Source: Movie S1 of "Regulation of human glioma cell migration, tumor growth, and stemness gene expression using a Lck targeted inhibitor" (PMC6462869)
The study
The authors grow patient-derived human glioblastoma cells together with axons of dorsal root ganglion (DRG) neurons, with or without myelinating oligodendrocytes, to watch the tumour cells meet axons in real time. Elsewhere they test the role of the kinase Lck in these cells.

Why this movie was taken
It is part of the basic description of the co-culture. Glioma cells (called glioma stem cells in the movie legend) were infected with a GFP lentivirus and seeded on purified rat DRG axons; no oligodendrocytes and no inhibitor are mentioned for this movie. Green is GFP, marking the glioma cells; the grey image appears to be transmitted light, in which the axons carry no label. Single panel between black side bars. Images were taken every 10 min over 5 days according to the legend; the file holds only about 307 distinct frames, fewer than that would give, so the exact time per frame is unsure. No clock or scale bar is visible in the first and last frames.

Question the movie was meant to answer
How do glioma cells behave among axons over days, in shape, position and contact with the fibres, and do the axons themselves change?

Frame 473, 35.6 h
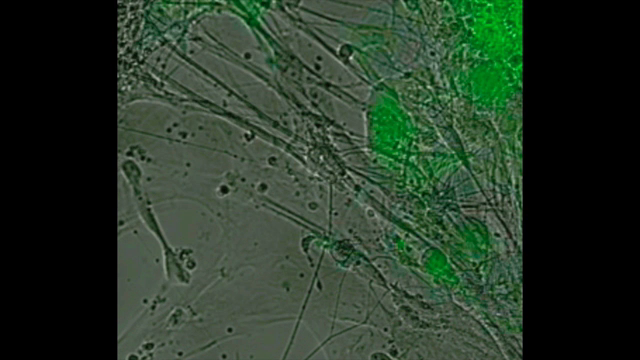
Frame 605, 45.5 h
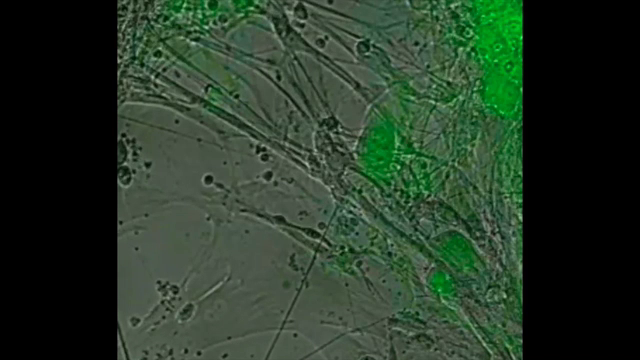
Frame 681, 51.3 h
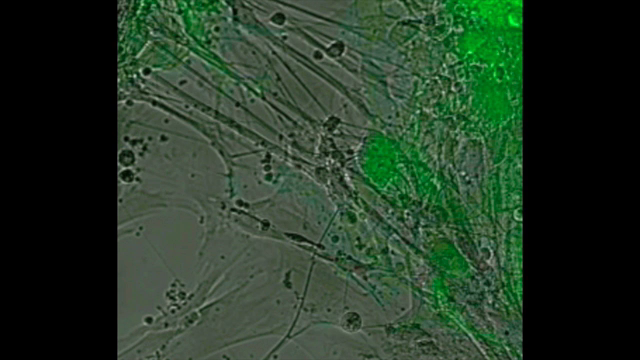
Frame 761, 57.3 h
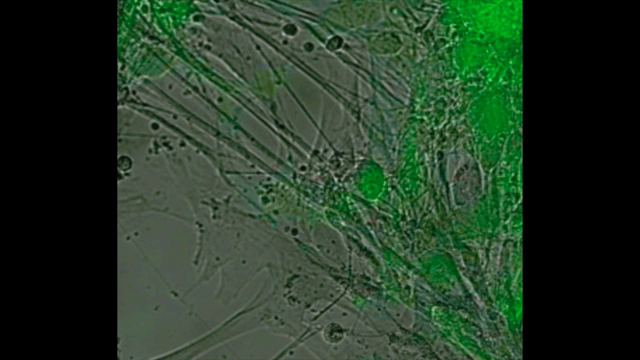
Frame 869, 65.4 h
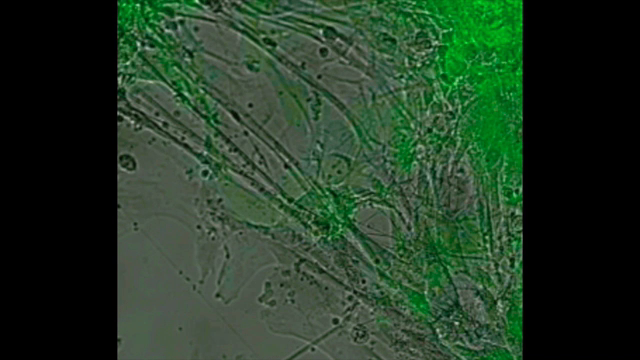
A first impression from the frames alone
An axon strand peels off along the path of a glioma process and stays bowed after the link fails. Frames: a GFP-positive process crosses the fascicle at about 46.6 h, the outermost strand leaves the bundle along the same path from about 47.5 h, and the link breaks at about 54 h. The strand does not snap straight; its bow lasts beyond 56 h while the fascicle moves toward it. Established: axon bundles balance tension against mutual adhesion. Inference: a glioma pseudopod unzipped one axon, and friction or a remaining cross-link held the new shape. Slow relaxation after load loss suggests plastic rather than purely elastic rearrangement. This is the best spatial and temporal match in the movie between a glioma process and a changed axon.

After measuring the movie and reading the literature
Tumour cell arm meets an already-parting nerve fibre
In one event in one movie, an outer strand of a nerve-fibre bundle that had already begun to part bowed out faster while a green tumour-cell arm crossed it, and other attachments remained that could hold it bent after the arm's link broke.

What speaks against the claim comes first. The strand had begun to leave the bundle before any green process was detectable there: a fork shows from about frame 490-502 and is some 15 px wide by 586. This meets part of the first reader's own refutation test. Of three GFP crossings of this fascicle, only one goes with clear widening; the second left the gap unchanged and during the third it closed. The faster phase starts at 586-592, as GFP arrives over the bundle but a few images before it crosses the outer edge. Earlier, the bundle edge near the far hub moved and bent steeply with almost no GFP nearby. Axon-only cultures, cutting and force measurement cannot be had from this material.

What remains is one event. A GFP-positive process reaches the bundle at 592-604, crosses its edge at 610-616 and runs on across the floor; the outer strand bows along the same path by 628-640. The gap between strand and bundle widened by 0.2-0.45 px per image before and 1.2-1.7 px during this crossing, in guided tracks and in the two unguided tracks that followed the strand. A GFP-positive link joined the apex until it went between 712 and 718. The likeliest reading, at about even odds, is that the glioma process added a pull to a strand already parting. Spontaneous unzippering, or pulling by unlabelled cells or axon side-branches, with the process only following, is the main rival; axon cultures show such mechanics (PMC5478281).

The persistence does not show plasticity. A transverse fibre still joins the apex to the bundle after the break, and a new GFP contact adjoins it by 730-736. The junction shifted back slightly, partly by drift and starting before the break. The gap later closes because the bundle moves toward an almost still strand. Whether these attachments carry load is untested.

The paper already says that pseudopodia in this movie pull and deform individual axon fibres. The figures viewed that bear on the co-culture (Figs 1, 2, 5) and on pseudopodia (Fig. 4) do not measure it. Movies S2 and S3 are brain reconstructions, so no repeat or control exists. Absolute time is uncertain, because about 267 distinct images were recovered. The finding is one measured instance of a behaviour the paper reports, with cause and mechanism untested.

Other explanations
1. The strand parts on its own, through changing bundle tension, or through unlabelled cells or axon side-branches, and the glioma process only follows: about 35%. For: splay about 15 images before green contact; speed-up 3-5 images before the outer edge is crossed; large bundle movement with almost no GFP nearby; spontaneous unzippering and pulling side protrusions are described in PMC5478281. Against: the 3- to 7-fold faster widening falls within the first crossing, and a GFP-positive link joins the apex.
2. Plastic or frictional rearrangement after true load loss (first reader): about 8%. For: no snap-back. Against: apex still attached, and a small backward shift.
3. The strand is partly the glioma cell's own thin process: about 5%. Against: it is continuous with the fascicle edge before GFP arrives, and its GFP is at the fascicle's level (0.4-3.3 against 2.4-3.9, frames 670-700).
4. Drift or focus artefact: about 2%. The gap is differential and the fork is seen directly.

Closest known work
PMC6462869 (source paper; opened at searched passages): nearest. Same movie and same claim that pseudopodia pull and deform single axon fibres. It does not describe the earlier splay, the change of speed or the attachments after the break.
PMC5478281 (eLife 2017; opened at searched passages): axon shafts zip and unzip by competition of tension and adhesion; external pulls unzip bundles; entangled junctions resist; side protrusions pull neighbours. Same mechanics; olfactory axons, and no glioma cells in the passages read.
PMC4699001 (not opened): abstract of the same zippering work. PMC6503361 (not opened): glioma stem cells move helically around axon bundles in slices.
What is left as new: only a measured time course of one instance. Searches returned no measured glioma-driven unzipping in titles or abstract openings, which is not proof of absence.

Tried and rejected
Free tracking at x=213 and 220 jumped fibres; guided tracks are semi-manual and their guides could bias slopes. An unguided outer-edge tracker was therefore run: x=205 and 213 followed the strand; x=209 jumped from fascicle to strand at contact (its apparent +3.0 slope is discarded) and x=220 locked on the main fascicle. Junction template tracking slides a few px along the transverse fibre. Averaging frames found no green process before contact beyond control, though a very thin dim one cannot be excluded; it showed only faint unlabelled lines below the apex.

